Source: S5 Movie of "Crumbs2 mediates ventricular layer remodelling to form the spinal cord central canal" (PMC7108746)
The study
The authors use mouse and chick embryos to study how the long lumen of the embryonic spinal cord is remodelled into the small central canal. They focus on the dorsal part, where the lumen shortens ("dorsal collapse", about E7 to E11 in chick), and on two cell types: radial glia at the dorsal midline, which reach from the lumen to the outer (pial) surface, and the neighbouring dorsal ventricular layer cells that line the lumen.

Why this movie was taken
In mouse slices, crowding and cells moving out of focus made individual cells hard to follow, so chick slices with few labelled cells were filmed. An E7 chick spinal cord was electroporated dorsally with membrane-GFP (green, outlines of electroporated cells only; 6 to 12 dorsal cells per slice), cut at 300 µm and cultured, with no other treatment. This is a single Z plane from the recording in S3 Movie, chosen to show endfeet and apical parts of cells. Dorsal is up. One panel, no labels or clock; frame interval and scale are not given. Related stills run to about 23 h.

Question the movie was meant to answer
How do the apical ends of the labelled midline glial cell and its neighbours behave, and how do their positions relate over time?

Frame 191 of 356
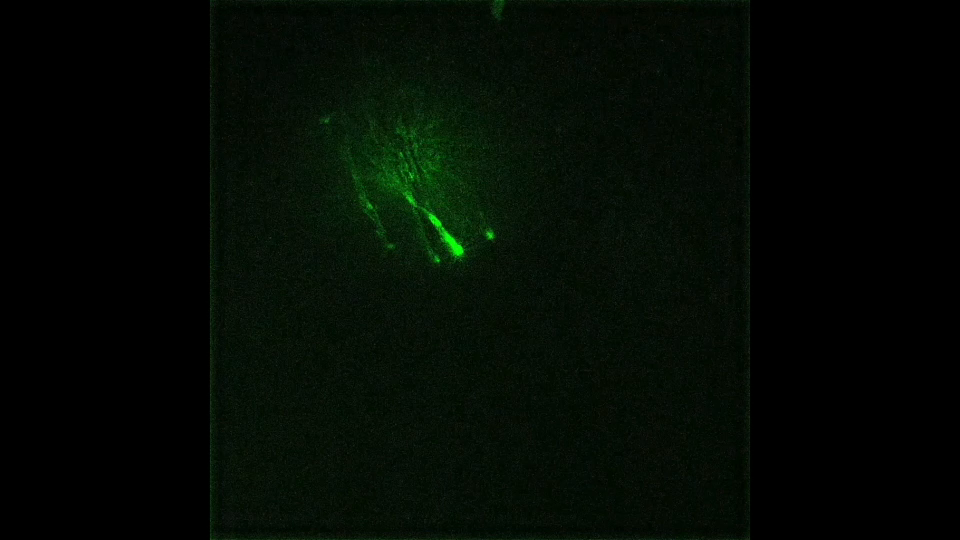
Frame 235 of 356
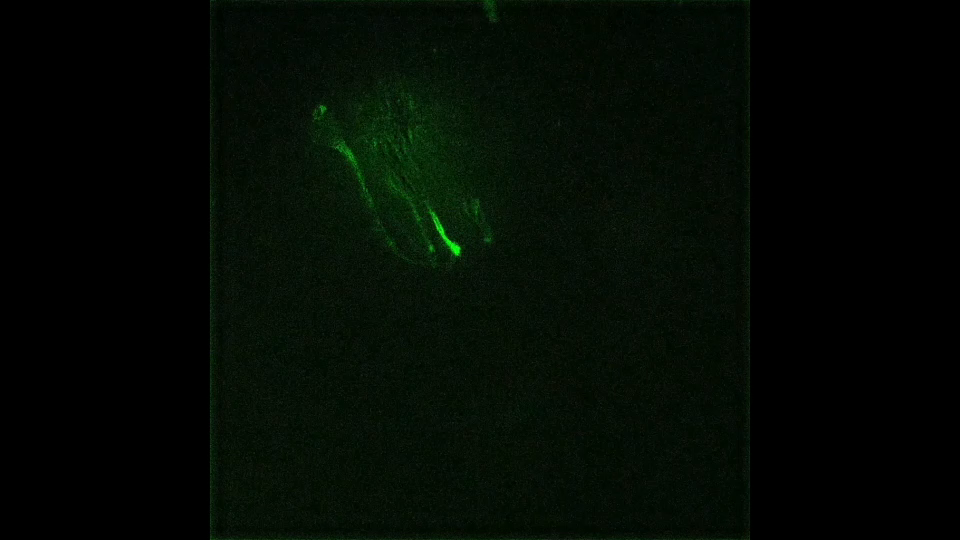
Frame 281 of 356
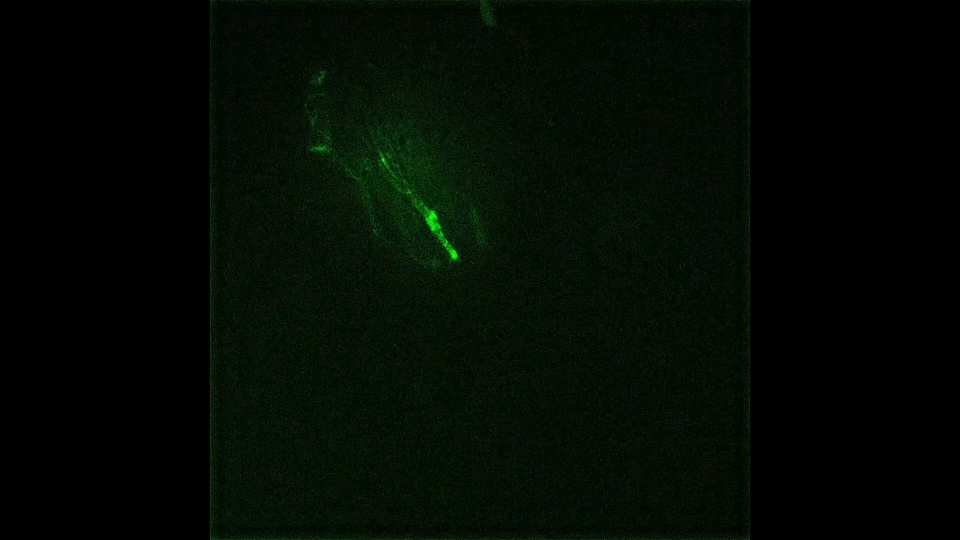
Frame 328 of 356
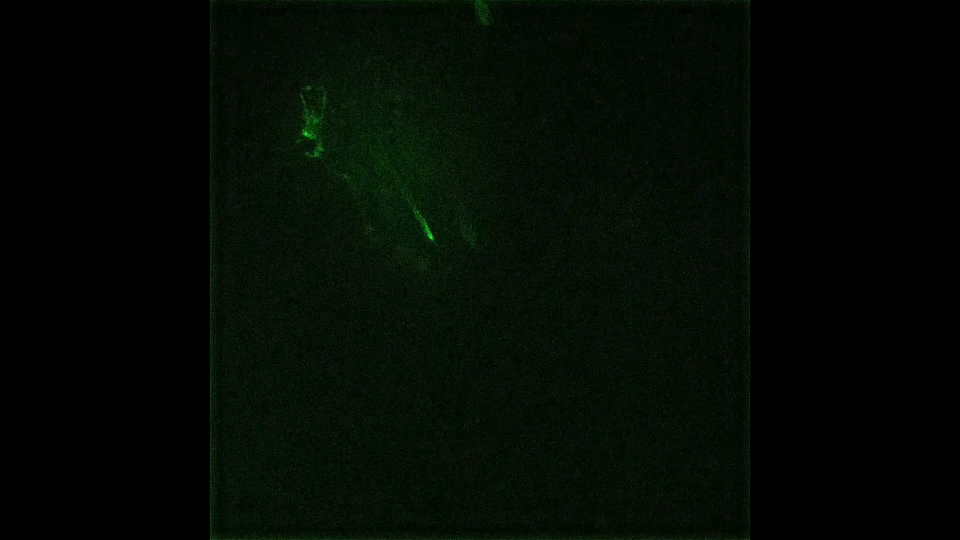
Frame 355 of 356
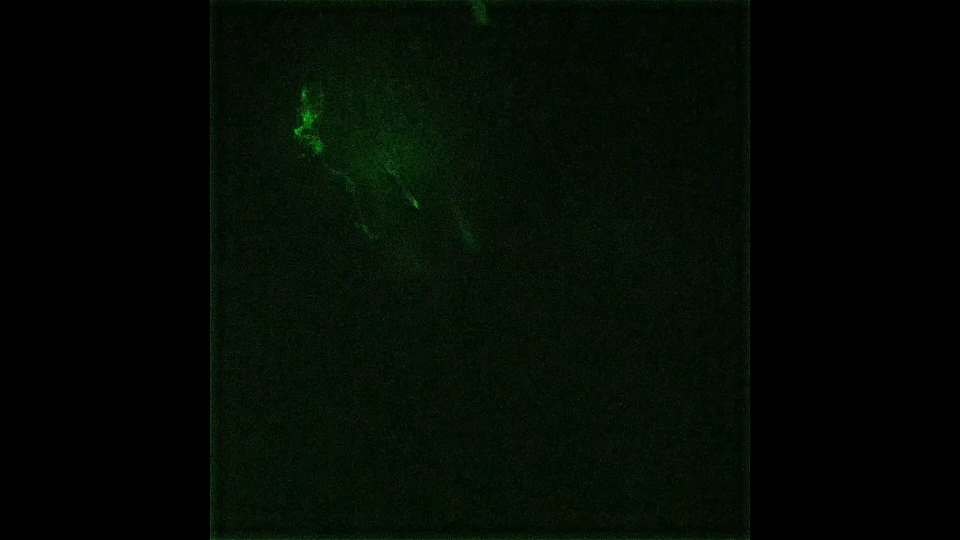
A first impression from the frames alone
A labelled patch remains at the lumen after the partner withdraws. Frames show the partner tip moving dorsally while a faint patch stays below (243, 253, 263, 281). Traces of the patch remain while the bright endfoot later moves away from it (about 304-328). Apical abscission, in which a newborn neuron sheds its apical tip, is established in chick spinal cord. Inference: withdrawal during dorsal collapse may use the same shedding step and leave apical membrane at the lumen. Alternatively, the patch is the end of the separate cell's thread.

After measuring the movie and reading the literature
The leftover patch is another cell's foot
In one withdrawal event in one slice, a small spot does stay at the lumen when a cell pulls away, but it is most likely the tip of a thin thread from the neighbouring midline glial cell, as the source paper draws it, and not a fragment shed by the departing cell.

When a labelled cell leaves the lumen of the E7 chick spinal cord, does it leave its apical tip behind? The first reader saw a spot remain after the middle ('partner', pink in the paper) cell withdrew, and suggested shedding, or else a neighbour's thread. This is one event in one slice, and the deciding test, a second colour or apical marker, cannot be run on this movie.

The spot is real. Among 107 distinct time points it separates from the partner's rising tip at f231-235, stays near (434,262) to f284 at 10-27 times background SD, then drifts left and fades.

The evidence weakest for my reading comes at the release itself. In f238-251 only 1 of 5 time points shows a strong link between the spot and the left (midline glial) cell, and at f241 there is none. The partner's tip had also begun to rise (y 257 to 248) before the spot was clear, so I cannot say the spot was there before the partner moved.

Still, the left cell is the likeliest owner. Its thread reaches the partner's foot at f228 and ends on the spot's exact pixels at f235. Scored with fixed templates against 16 displaced copies, the left link is at least twice the best copy at 13 of 22 time points from f228 to f298, against 0 of 8 late time points after the spot has gone and 0 of 2 before. A looser criterion gives 21 of 22, but also 6 of 8 late controls, so it proves little. Averaging f261-284 without the template frame gives 3.12, against at most 0.83 for copies.

At f255 and f258 another thin thread, probably the partner's, reaches the lumen with its tip 7-11 pixels from the spot. So the spot is not that thread's tip. The thread may have re-extended, so it does not exclude an earlier break.

The paper reads this event the same way. Fig 3C/C' draws the left thread red, ending at the vacated place, and the text calls it the glial endfoot ratcheting down. S3B Fig draws a similar thread in a second slice. The authors dropped 'abscission' in revision because a thin thread seems to persist. Abscission with a visible severed particle is known in newborn chick neurons (PMC5653239). None of five other movies shows a clear shed fragment, but most could not.

Verdict: spot confirmed; shedding not supported, though a remnant touching the endfoot is not excluded; already in the source paper.

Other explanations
(a) Membrane shed by the partner (apical abscission): about 10%. For: the spot separates just below the rising tip (f231-235) and is not strongly linked to the left cell at f238-245. Against: the left thread already ends on those pixels at f235, and the spot then sits on that thread for most later time points. The authors dropped 'abscission' in revision.

(b) Tip of the partner's own persistent thread: about 5%. A thin thread, probably the partner's, reaches the lumen at f255/258 (2 time points; also S3 f233/236, same event). Its tip is 7-11 px from the spot and resolved from it, and the spot outlasts it. This thread does not by itself rule out earlier shedding, since it may have re-extended.

(c) Mixed: a shed remnant touching or taken up by the left thread's tip: about 5%. Not excluded.

(d) Noise, repeated frame or bleed from the bright endfoot: excluded for f241-284 (10-27 SD over distinct time points, dark gap). After about f305 the spot is broad and faint, so the 'traces' there are weak.

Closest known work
PMC7108746 (opened; source) is nearest: same event, patch drawn as the glial endfoot, abscission withdrawn in the reviewer reply. Left as new: only the frame-by-frame link count, no new biology. PMC5653239 (opened passages): apical abscission in newborn chick spinal neurons, with a severed particle and shed apical/ciliary membrane; different stage and cell type. PMC8995095 (opened passages): chick endfeet send lateral protrusions to non-neighbouring cells; resembles a thread reaching a neighbour's foot, but earlier and on a scale of minutes. PMC6956438 (opened passages): mouse dorsal collapse in fixed tissue. PMC7252506 and PMC5945229: abstracts only.

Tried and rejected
Free path-tracing was contaminated by the bright endfoot (f321 median 35), cut off the partner tip at y 256, and did not separate late frames without a spot from earlier ones; replaced by fixed templates with displaced copies and early/late controls. The loose template criterion passes 6 of 8 late controls, so it is not relied on. The f238-245 average passes it only modestly (1.98 v 0.79 and 1.10). Templates come from f278 and f235, so those two frames are partly circular. I withdrew my earlier claims that the spot was present while the partner's tip was still fully down, and that the f255/258 thread proves no break had occurred. First S3 crop misplaced, redone.

